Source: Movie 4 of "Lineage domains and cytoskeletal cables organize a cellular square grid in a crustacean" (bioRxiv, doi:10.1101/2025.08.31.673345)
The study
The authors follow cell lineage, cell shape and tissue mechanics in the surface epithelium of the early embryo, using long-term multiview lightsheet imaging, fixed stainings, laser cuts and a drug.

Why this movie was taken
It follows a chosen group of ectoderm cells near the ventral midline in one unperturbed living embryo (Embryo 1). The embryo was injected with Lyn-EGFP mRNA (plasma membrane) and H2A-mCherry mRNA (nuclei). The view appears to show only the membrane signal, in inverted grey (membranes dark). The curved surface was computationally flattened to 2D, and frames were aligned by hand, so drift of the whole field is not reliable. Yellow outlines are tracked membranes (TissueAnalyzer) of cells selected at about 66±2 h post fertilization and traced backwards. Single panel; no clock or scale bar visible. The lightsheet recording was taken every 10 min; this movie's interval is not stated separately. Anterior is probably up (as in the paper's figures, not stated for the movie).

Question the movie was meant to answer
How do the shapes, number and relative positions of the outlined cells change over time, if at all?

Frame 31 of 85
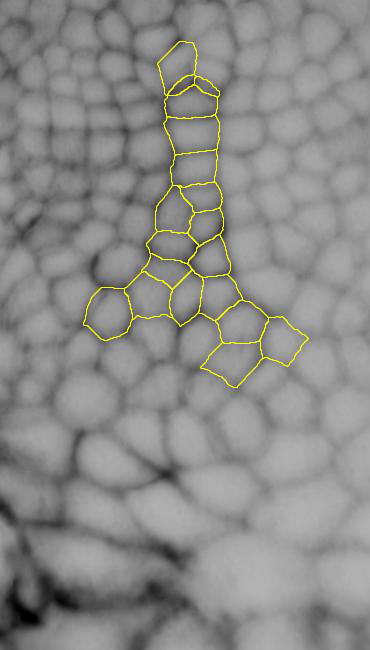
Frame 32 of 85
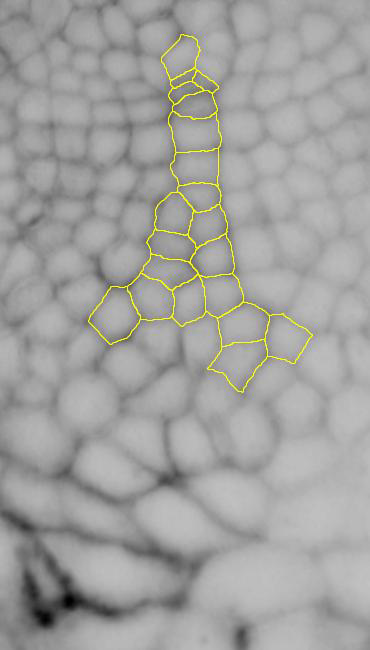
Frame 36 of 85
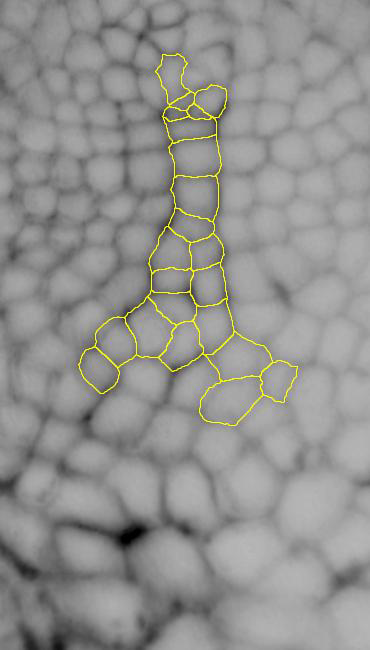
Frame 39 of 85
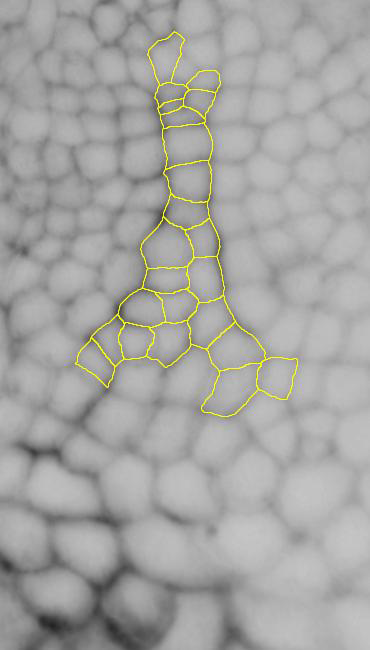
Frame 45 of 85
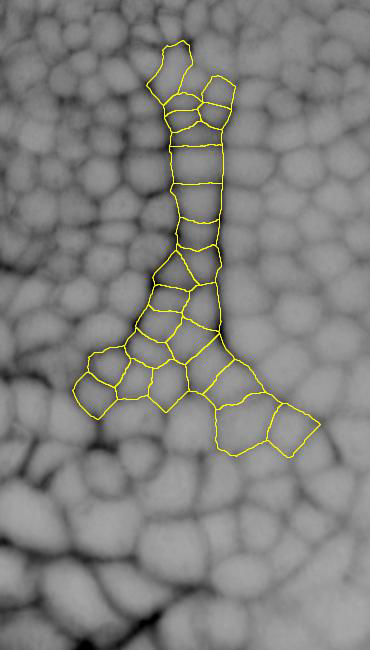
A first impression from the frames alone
Ratchet-like ordering: partial exchanges reverse, full-width ones do not. Seen: small contacts behind the file and at the front form, shrink and return (near frames 25-29, 48-50, 65-70), whereas no cell that spans the file between both flanks is seen losing its place in the sequence. Inference: touching both flanks may lock a cell in place, for instance through tension or adhesion along the flanks, so fluctuating exchange becomes directional. The alternative is that later exchange is rare simply because a full-width rung has no outlined side partner.

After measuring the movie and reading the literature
Midline cells keep order; cells behind reshuffle reversibly
In one crustacean embryo, 10 of 33 neighbour losses among the tracked cells outside the midline file were later undone, whereas six cells in the file never changed order; a special lock is not shown, because 3 of 7 cells let go of one edge again soon after spanning the file.

The tests a ratchet needs mostly failed or could not be run. Entry into the file was not shown to be less reversible than exchange elsewhere (0 of 3 against 10 of 33 regained, p = 0.54). Counted from first touching both flanks, 3 of 7 file cells lost one again, though only through short contacts near the resolution limit. No second embryo, non-midline control or single-junction cut was available.

What is seen is simpler. The ventral midline of this amphipod forms as a one-cell-wide file fed by a crowd of cells. Outlines were re-segmented and tracked. In the crowd, clear four-cell exchanges ran forward and back, the best three undone after 12-13 frames, about two hours at ten minutes a frame, far above tracing jitter. Nine of the ten regained walls are in the posterior crowd, not at the contact between the last rung and its pair that the first reader named. In the file, six rungs showed no inversion in 245 adjacent comparisons. So the observation is partly right: order along the file is kept, and many exchanges behind it are reversible.

The most economical account is wall length. Outside the file, loss within six frames falls from about half of the shortest walls to 1% of those over 30 px, and rung-rung walls are 26-50 px. Flank walls of 22 px or more were never lost, whether the cell touched one flank (0/206 windows) or two (0/523). At 10-22 px two-flank cells did better (0/100 against 3/48, p = 0.05), but not clearly once front cell 13 is included (4/120), so a weak lock at the short-contact stage is not excluded. This is correlation in one embryo with overlapping windows; what makes walls long is untested. Cells were also chosen by where they ended, so ejected cells could be missing.

The paper reports sequential addition, and aligned cells that remain square, and Fig. 4b'' shows entering cells gaining and losing sides. Its cuts find high recoil in the posterior intercalation zone but control-level recoil beside finished rung P1, against tension locking established rungs. Cutting a midline cable shortens the file, which shows cables help build it. Figure 6 does not follow contacts. I found no reversals reported. The nearest known result is the fly notum, where reversible exchange declines as packing orders; what remains is a new setting, seen once. A decisive test would compare equally short one-flank and two-flank contacts in Embryos 1-3.

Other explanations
1. Active two-flank lock by tension or adhesion (about 10%). For: the weak lean above; F-actin higher along both flanks, Rockout cuts the file from about 9 to 3 cells (Fig. 5), and embryos cut at one midline cable make shorter midlines (5-10 cells versus 12-19; Fig. S7). Those show cables are needed to build the file, not that they lock single cells. Against: 3 of 7 cells lost a flank after spanning; one-flank walls >=22 px equally stable; recoil beside finished rung P1 equals lateral controls and is 2-3-fold higher only at the posterior intercalation zone. Not tested: single-junction ablation with tracking of that rung.
2. Sampling/selection (about 20%): only 3 entries, none in the posterior after frame 53; cells were chosen because they ended in or near the file, so ejected cells may be missing.
3. Segmentation error (about 10% as main cause): can explain <=8 px flickers and perhaps all flank losses of cells 8, 2, 13; not the 12-13 frame reversals.
4. Division: accounts for gaps such as 4-12 and 4-18 (flagged DIV); excluded from the 33.

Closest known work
Nearest: PMC5703647 (opened), Drosophila notum. Same: exchanges are reversible, driven by junction fluctuations, and become rarer as packing orders. Differs: no single file, no oriented intercalation. Left as new: only the description of reversals beside an ordered file in an amphipod, n = 1 embryo.
PMC2543113 (opened): zebrafish muscle boundary capture; the same idea that reaching both boundaries fixes a cell, in another tissue.
PMC12951602 (opened): fly mesectoderm between actomyosin cables; says these cells do not exchange neighbours.
PMC5589913 (opened): Rab35 ratchet within single shrinking walls in the fly germband; minutes, not hours.
PMC2966392 (opened): Ciona notochord intercalates to a single column; no reversals in the passages read.
Frog notochord boundary capture is from memory; searches 24 and 28 gave no primary paper I opened.

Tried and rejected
Overlap-only tracking gave false small cells, replaced in checks. Starting each rung at its stable phase was biased and gave 0/94 against 6/58; from first touch, with divisions excluded, the contrast is 0/100 against 3/48, or 4/120 with cell 13 (a check was a script error). Entry versus interior reversal: p = 0.54. Could not be run: non-midline control cells (no outlines, blurred walls), other embryos (none in the movies), junction ablation.

